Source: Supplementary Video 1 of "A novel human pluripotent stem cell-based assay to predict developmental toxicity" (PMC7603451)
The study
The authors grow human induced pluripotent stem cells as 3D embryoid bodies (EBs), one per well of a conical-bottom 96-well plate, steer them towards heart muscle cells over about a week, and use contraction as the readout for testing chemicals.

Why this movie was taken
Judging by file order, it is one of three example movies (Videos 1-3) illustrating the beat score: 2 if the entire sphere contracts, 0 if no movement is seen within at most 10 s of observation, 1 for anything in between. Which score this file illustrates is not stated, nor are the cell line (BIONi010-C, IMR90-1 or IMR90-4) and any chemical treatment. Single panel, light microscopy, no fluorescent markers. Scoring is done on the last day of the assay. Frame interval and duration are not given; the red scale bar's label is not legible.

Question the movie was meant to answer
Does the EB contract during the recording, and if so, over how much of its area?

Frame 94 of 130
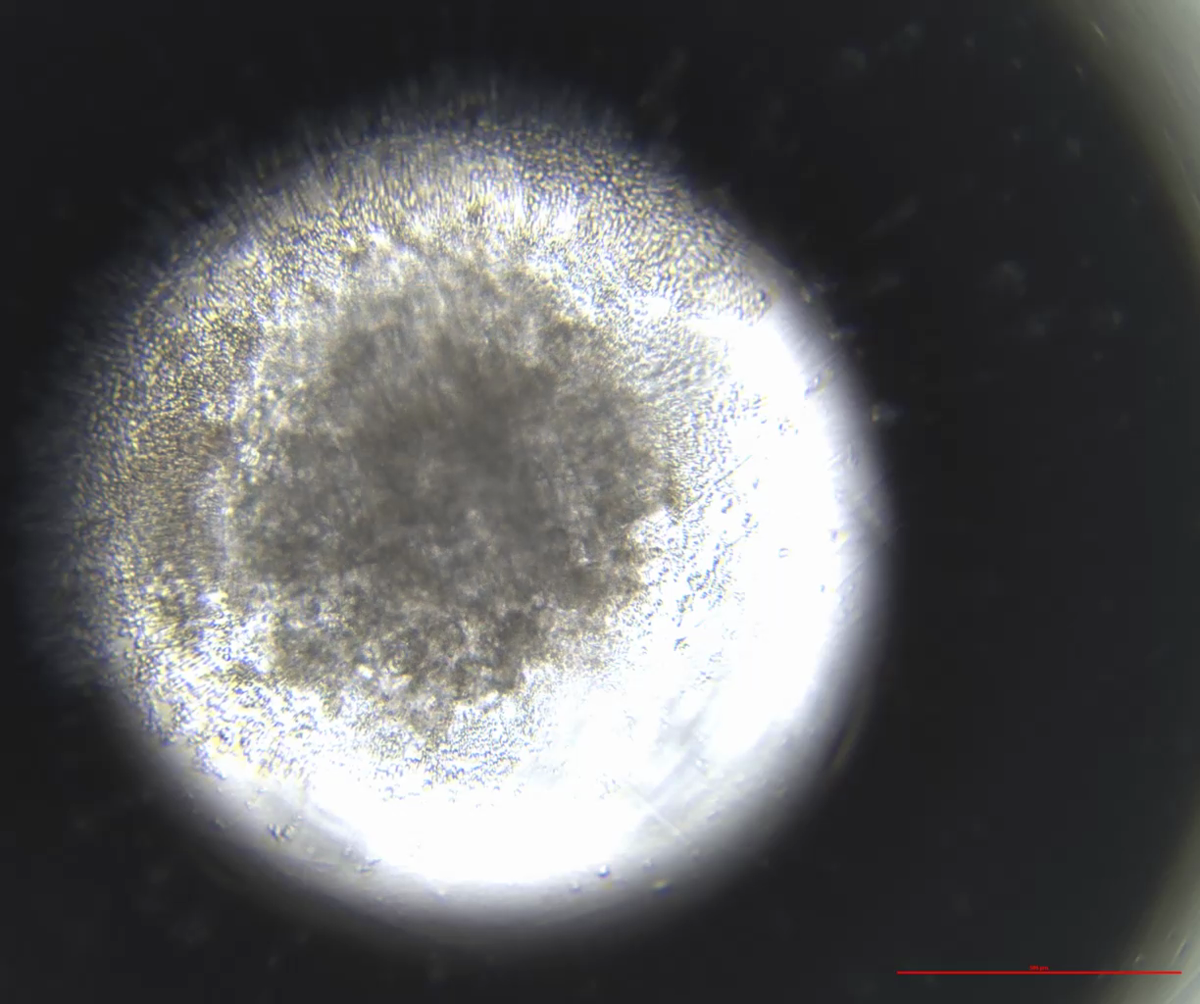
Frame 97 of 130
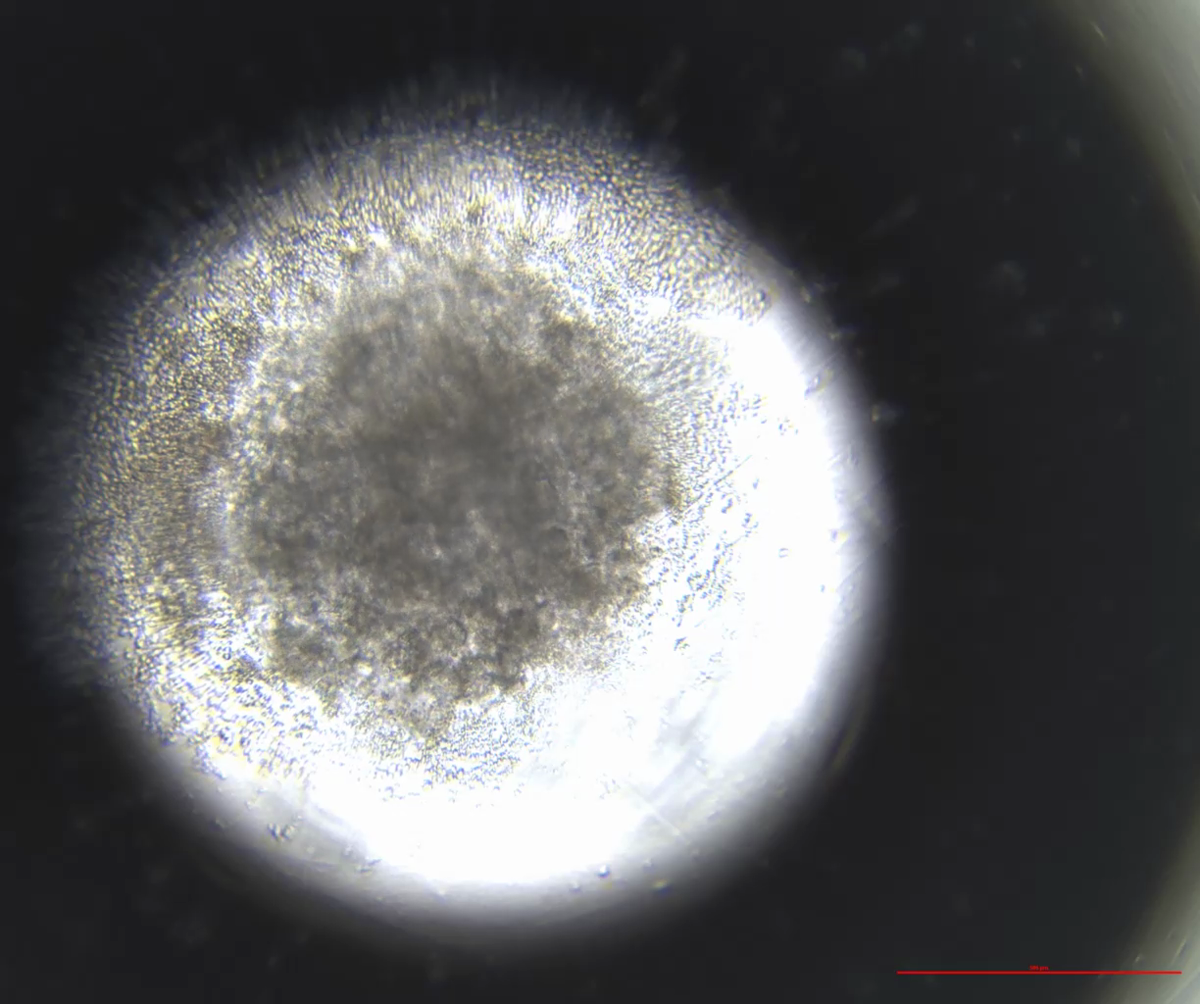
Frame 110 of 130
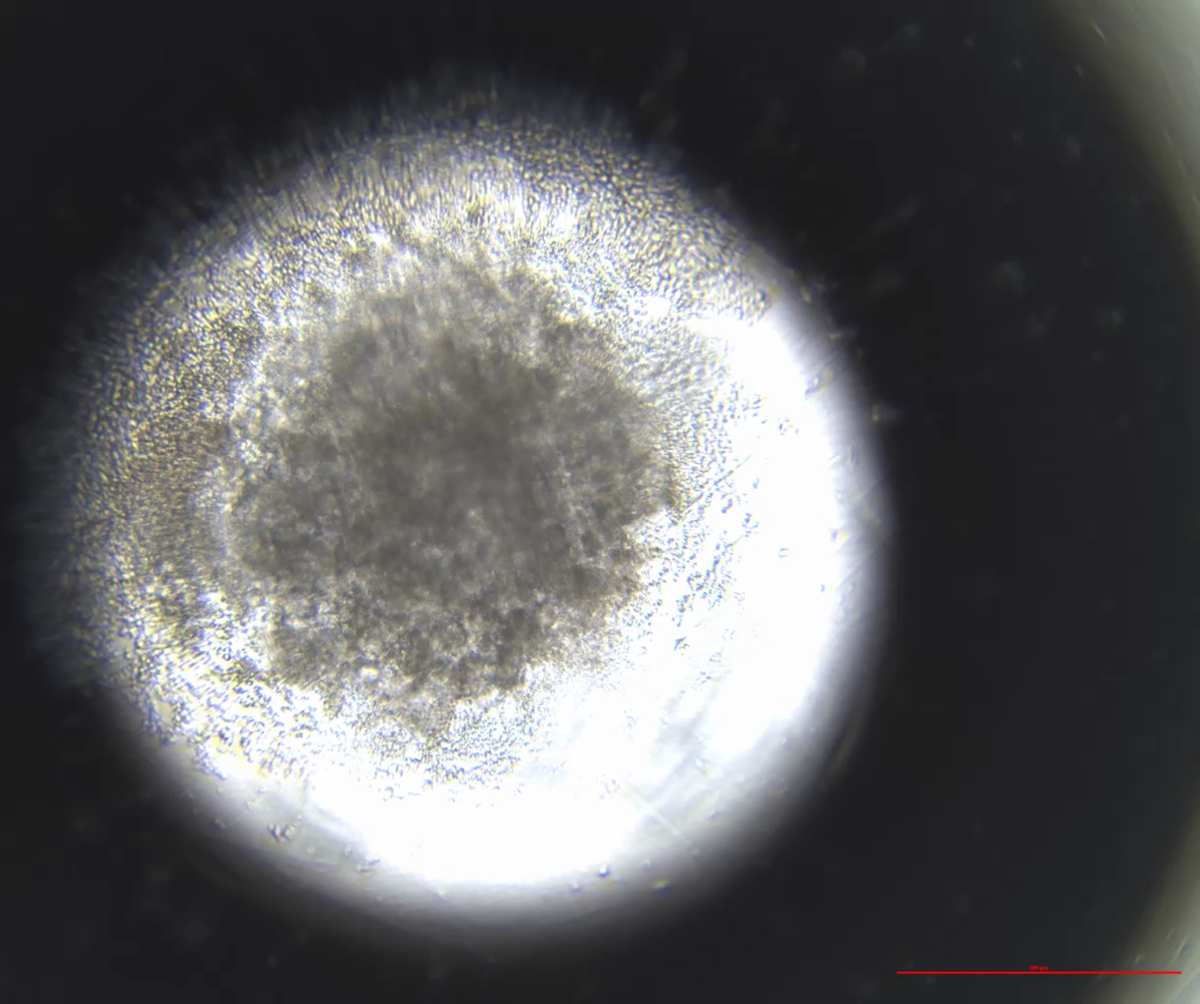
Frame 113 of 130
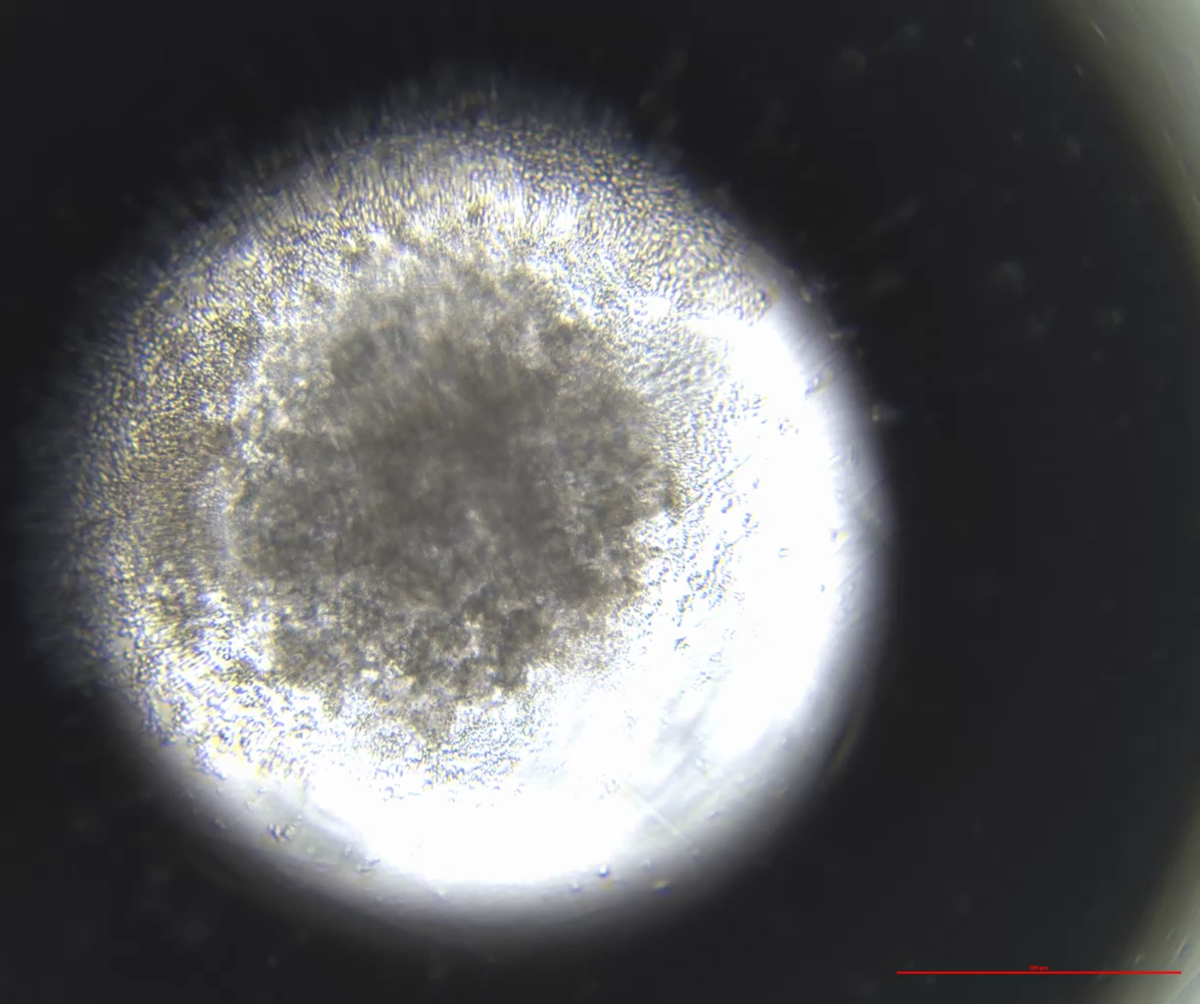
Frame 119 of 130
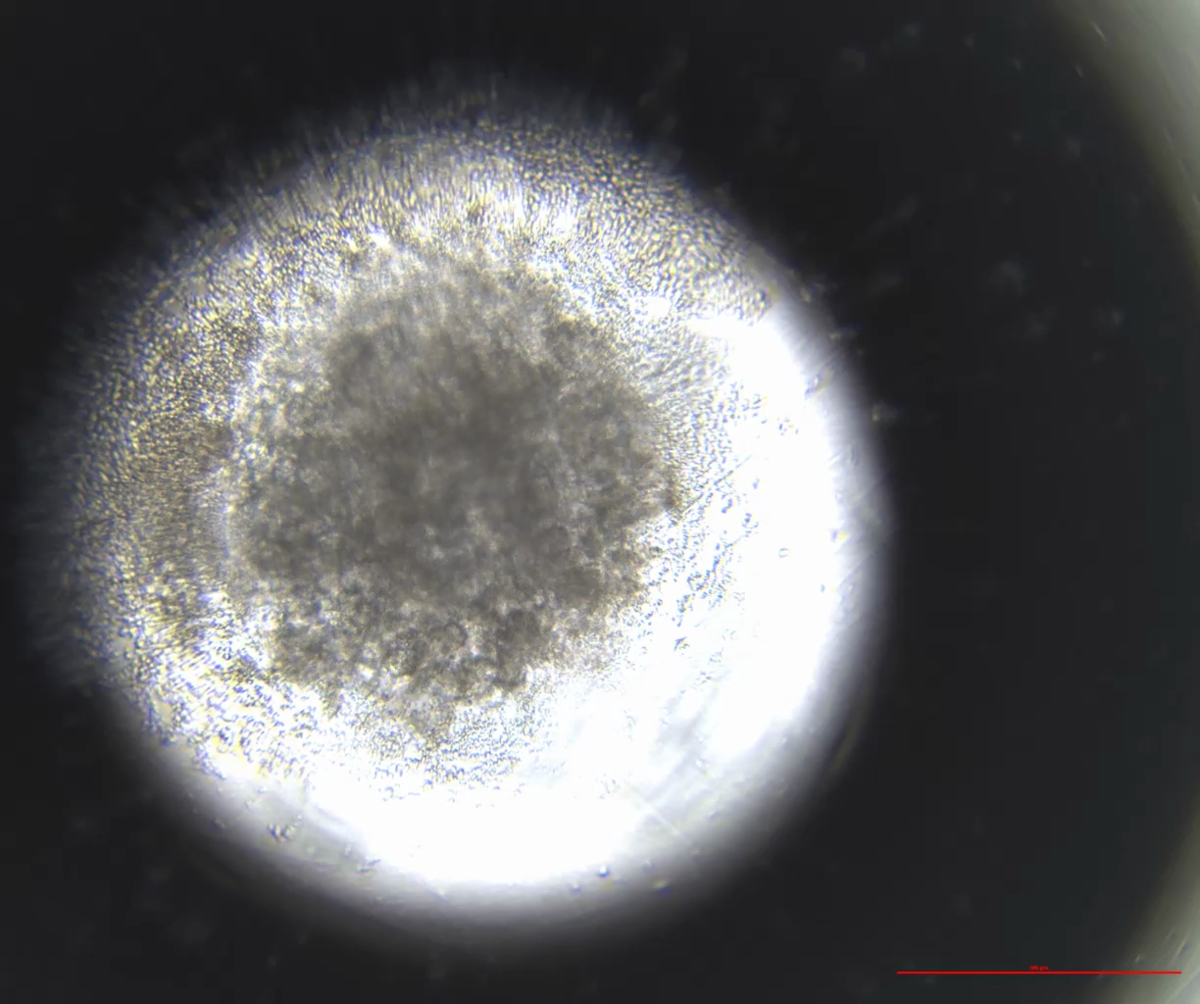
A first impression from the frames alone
After the only rest, excitation may cross to the left, linger there and return to the right by way of the top. Seen: motion starts in the lower-right rim (88-89), fills the right flank (90-91) and peaks on the left (94-95). It stays on the left (98-106), then appears in the top tissue (108-109), and the right flank is pulled inward at 110. Established: excitation that finds recovered muscle by another path can re-enter, and circulating waves occur in rings of human iPSC-derived cardiomyocytes. Inference: this order is what the first turn of a re-entrant circuit would look like, and it would explain how one orderly beat from rest turns back into continuous motion. A second beat from the right pacemaker, or an independent left pacemaker, is equally compatible. The path was seen once, in projection.

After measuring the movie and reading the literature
After a pause, movement crosses, lingers, then returns
In a fast-beating ball of human heart-like cells, the first contraction after the one pause spread from lower right to left, and movement reappeared at the top about 20 frames later, one usual beat interval; the film cannot show whether the signal circled back or a new beat began.

Re-entry is not tested by this movie. It records contraction in projection, the full sequence follows one pause in one embryoid body (1 of 1), and none of the four other movies repeats it.

What is seen begins clearly, because the tissue is still at about frames 83-87. The next beat starts in the lower-right rim at 87-88, takes in the right flank by 90-91 and reaches the left and top at 92-95, spreading round both sides. The left remains active until about 105 while the right is nearly still. Those parts of the first report hold.

The return is weaker. The top moves strongly inward at 107-109 and the right flank follows at 109-110. However, weaker upper-right motion is present at 106-107, the top already moved in the preceding beat, and the right flank does not robustly shorten until 112-113. The lower right shortens no later than the top. Much of the right-flank pull may be passive.

Timing gives a simpler account. Upper-right and top tissue reaches peak inward displacement at 10, 29, 48, 67, 94 and 114: intervals of 19, 19, 19, 27 and 20, the long one spanning the pause. The event at 107-114 is therefore the next beat at the usual interval. Against a perfect clock, weaker peaks follow at 122 and 128. Before the pause the top and right move together and the left follows by about 8 frames, although swaying of the whole body could produce much of that lag. I favour a fast focal or multifocal rhythm with uneven spread (about 60%). A circuit with a 19-frame turn gives the same interval (about 25%), but tests for rotation are inconsistent: no preferred neighbour lag and winding that changes sign. The different starting place of the after-rest beat also argues against one fixed pacemaker.

All five figures, the supplement and the relevant text report beat scores, expression and size, not propagation or rhythm. File order cannot be the paper's video order: video 4 should beat fast, yet the fourth file is still. This movie is probably that video, an embryoid body at 1.3 uM epoxiconazole, but that is inferred and no effect of the chemical can be claimed from one movie.

Focal activity, occasional re-entry and burst pauses are known in rat cultures and re-entry in hiPSC rings and loops. What remains is a modest descriptive case. Calcium or voltage imaging would be needed to decide.

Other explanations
(1) Re-entry, first turn of a circuit: about 25%. For: left-to-top-to-right order of large motion at 107-110; graded lags UR, LR, B, L (0, 4, 7, 8) before the pause; phase winding +1 for inward motion at period 19, frames 1-76. Against: winding is 0, +1 or -1 by half-movie, period and rigid removal, and 0 for frame change and strain at 19; neighbouring sectors best at lag 0; top and right move together (lag 0); same interval before the pause, so nothing marks 107-110 as a first turn; right flank not robustly shortening at 110.
(2) Independent left source at 98-106, spreading to the top: about 10%. For: continued left motion with small re-increases and irregular left intervals. Against: no separate left onset resolved.
(3) Passive mechanics: contributes to right-flank movement at 106-107 and 110-111 (rigid dx -0.35, -0.56, -1.07 px); cannot explain the local top motion alone.
(4) Imaging artefact: under 3%; only the spike at 101.

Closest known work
Nearest in behaviour, PMC4452796 (opened, passages): neonatal rat monolayers with mostly focal ectopic activity, occasional spontaneous re-entry and pauses between bursts. Differs: rat, 2D, calcium maps.
Nearest for the claimed mechanism, PMC7070090 (opened, passages): spontaneous re-entrant waves at about 2-4 Hz in 3D hiPSC-cardiomyocyte rings. Differs: engineered ring, calcium imaging.
PMC10850789 (opened, passages): travelling waves in closed-loop hiPSC monolayers, 220 vs 32 bpm; pillar-defined path, electrodes.
PMC10604593 (opened, passages): review of in vitro re-entry models. PMC10944425 (opened, passages): same group, retests epoxiconazole; no rhythm passage returned.
Left as new: only a description of one pause and recovery in one solid EB, by contraction. Searches, titles and abstracts only, found no matching report.

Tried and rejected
Steady rotating wave: no preferred neighbour lag, unstable winding, top and right in step. Repeated template of 107-110: similarity up to 0.54 at distant frames for 108-110 (0.69 for 107, with nearby 112), no shared clean order. Order of top versus right at each surge: top's fastest inward motion was earlier in 5 of 6 surges and tied in 1, reversed in the after-rest beat, but several maxima fall 6 frames early and may belong to the previous surge, so not used. Lag after the pause: left leads or trails upper right by 9 in a 33-frame stretch, uninterpretable. Strain as activation map: sign varies with method and mask. First-harmonic phase: clockwise at 105-112, then jumps and reverses at 113-117. First plot of other movies gave no output, redone. Positive control: the frame-difference measure finds discrete beats in MOESM3, MOESM4 and MOESM6 and none in MOESM5.

